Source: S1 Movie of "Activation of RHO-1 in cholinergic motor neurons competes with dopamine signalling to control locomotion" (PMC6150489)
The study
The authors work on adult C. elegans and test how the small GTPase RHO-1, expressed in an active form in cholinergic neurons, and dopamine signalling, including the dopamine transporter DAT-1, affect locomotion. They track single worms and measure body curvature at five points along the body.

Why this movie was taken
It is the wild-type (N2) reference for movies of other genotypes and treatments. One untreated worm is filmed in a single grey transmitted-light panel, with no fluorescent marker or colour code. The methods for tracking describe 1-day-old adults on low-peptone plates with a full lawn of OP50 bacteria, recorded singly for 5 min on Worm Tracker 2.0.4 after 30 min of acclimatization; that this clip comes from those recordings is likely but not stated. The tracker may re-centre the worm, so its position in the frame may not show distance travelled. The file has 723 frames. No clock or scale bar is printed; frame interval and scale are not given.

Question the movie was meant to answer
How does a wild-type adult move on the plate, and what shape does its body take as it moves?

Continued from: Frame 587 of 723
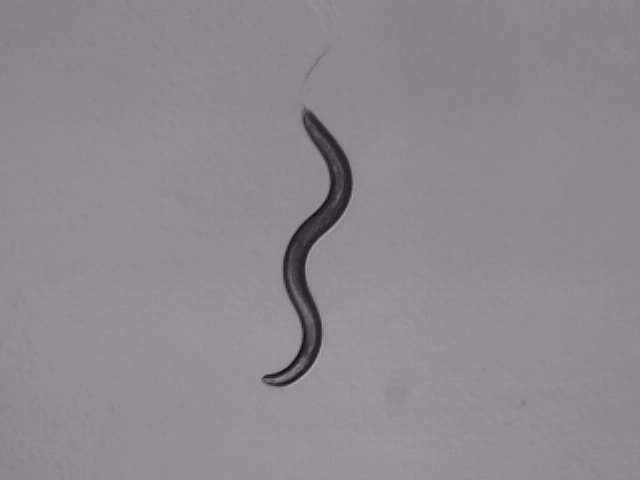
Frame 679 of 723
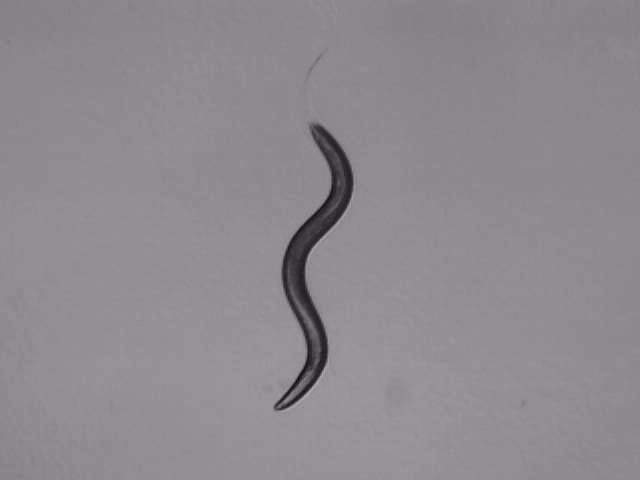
The wild-type worm reverses for the first time in the movie. It backs up by about 13% of a body length in the first third of the interval, creeps forward a little, stalls, then crawls forward again and ends slightly beyond its starting point. The field is still, so this is real movement: the tail slides back into its own groove, and the head pulls away from faint marks it had left on the lawn.

The large bends stay almost fixed on the plate as the body backs through them, so along the worm they shift toward the head and the front bend runs out at the nose. Drive has probably switched from B-type to A-type motor neurons; in other work, AVA command interneurons promote this switch (PMC5780044). No trigger is visible.

The head and neck then lie almost straight for about 30 frames through the stall. As forward drive returns, the nose curls again and this becomes a new neck bend on the same side as before, so the half-wave cut short by the reversal is rebuilt. The earlier slowdown may therefore have led into the reversal, which weakens the case for simple dopamine-dependent slowing.

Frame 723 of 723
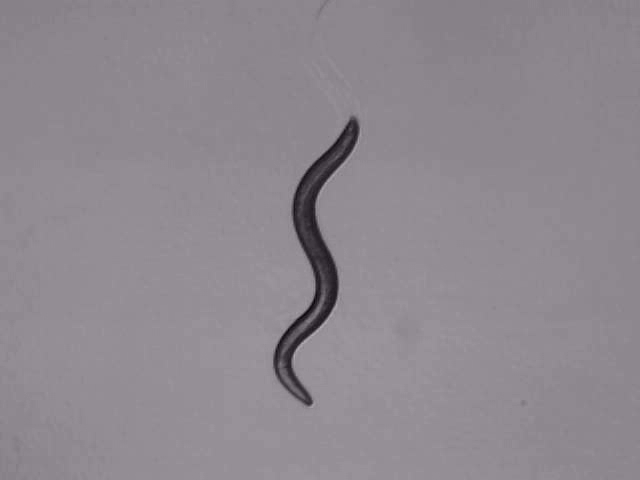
The wild-type worm settles back into forward crawling after its reversal, and its head alternates sides again. The nose stops swinging about a third of the way through, hooks to the opposite side, then relaxes, leaving a rounded bend behind the pharyngeal region. Head motor neurons have probably switched which neck muscles contract. The hook's sharpest part was probably a foraging swing added to this half-wave.

The previous neck bend now lies toward mid-body and the rearmost has run out at the tail, as expected if B-type neurons again relay activity rearward. Corrected for re-centring, the worm advances nearly a fifth of a body length without backing up, but over 44 frames. This steady 4% per ten frames is well below the 6–7% of the fast stretches, yet close to the pace at the start of the movie. Drive may still be recovering, or the worm may simply be back in a slower but normal forward state. The bends slip by only about 2%, so grip is not the limit.

The movie thus shows a wild-type norm of regular bends and efficient forward crawling at more than one pace, with two slowdowns and one brief reversal; it cannot show what RHO-1 or dopamine contributes.

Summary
A *C. elegans* adult crawls by contracting body-wall muscle alternately on its dorsal and ventral sides. In other work, cholinergic motor neurons excite one side while GABAergic neurons relax the other, and B-type neurons with stretch feedback pass each bend tailward. This worm crawled forward for most of the movie. It began at about 4.5% of a body length per ten frames, sped up to 7–8% soon after frame 57, and in the steady stretches (roughly 91–277 and 347–537) kept about 6–8%. There the head usually changed sides about every 35 frames, with one half-wave of more than 50 frames (about 447–501). Head and tail advanced about a fifth to a quarter of a body length per half-wave, while larger bends stayed nearly fixed on the plate, so the surface turned almost all of the wave into thrust. Forward travel dipped during frames 277–313 and had largely recovered by 347. It slowed again during 537–587, then the worm backed up by about 13% of a body length early in 587–679, probably through A-type neurons, stalled with its head nearly straight, and resumed crawling forward. By 723 the head alternated sides again, at about 4% per ten frames, close to the opening pace.

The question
This wild-type worm moves mainly by smooth forward crawling, with two slowdowns and one short reversal. Its body usually holds about four alternating bends (three to five), of similar average depth on the two sides although single bends vary. They travel tailward along the body, and the tail follows the path set by the head. Frames 1, 155, 313 and 473 show this posture; the 91–277 interval shows the regular rhythm, 277–313 and 537–587 the slowdowns, and 587–679 the reversal. Sampled frames of the paper's nRHO-1* movie show the contrast: that worm coils tightly on itself and stays in one place. The movie answers the question clearly for this animal's shape and gait, but only partly for wild type in general. It shows one worm without a time or length scale, and cannot test RHO-1 or dopamine.

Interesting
1. The nose kept bending while the body nearly stopped (277–313, 537–587), and the body kept sliding at nearly 6% per ten frames while the head held one side for over 50 frames (about 447–501). Head and body drive may therefore be partly separable. The observation is fairly sure; the cause is a guess. Calcium imaging of head and B-type neurons in crawling worms, with and without dopamine signalling, would test it.

2. The second slowdown came before the reversal, but the first did not. Slowing may sometimes mark a shift from forward to reverse command. Confidence is low, with one reversal. Many recordings, plus imaging of AVA and AVB, would show whether slowing predicts reversals.

3. The worm's heading turned gradually in one direction, by roughly 45° between frames 1 and 723, without a sharp turn. The turning is fairly sure, because the body axis and the path on the plate agree, yet average bend depth on the two sides differed by only a few percent. A small dorsoventral bias or steering toward a cue could explain it. Comparing dorsal and ventral curvature in many worms on uniform lawns, using the vulva to identify sides, would separate these.

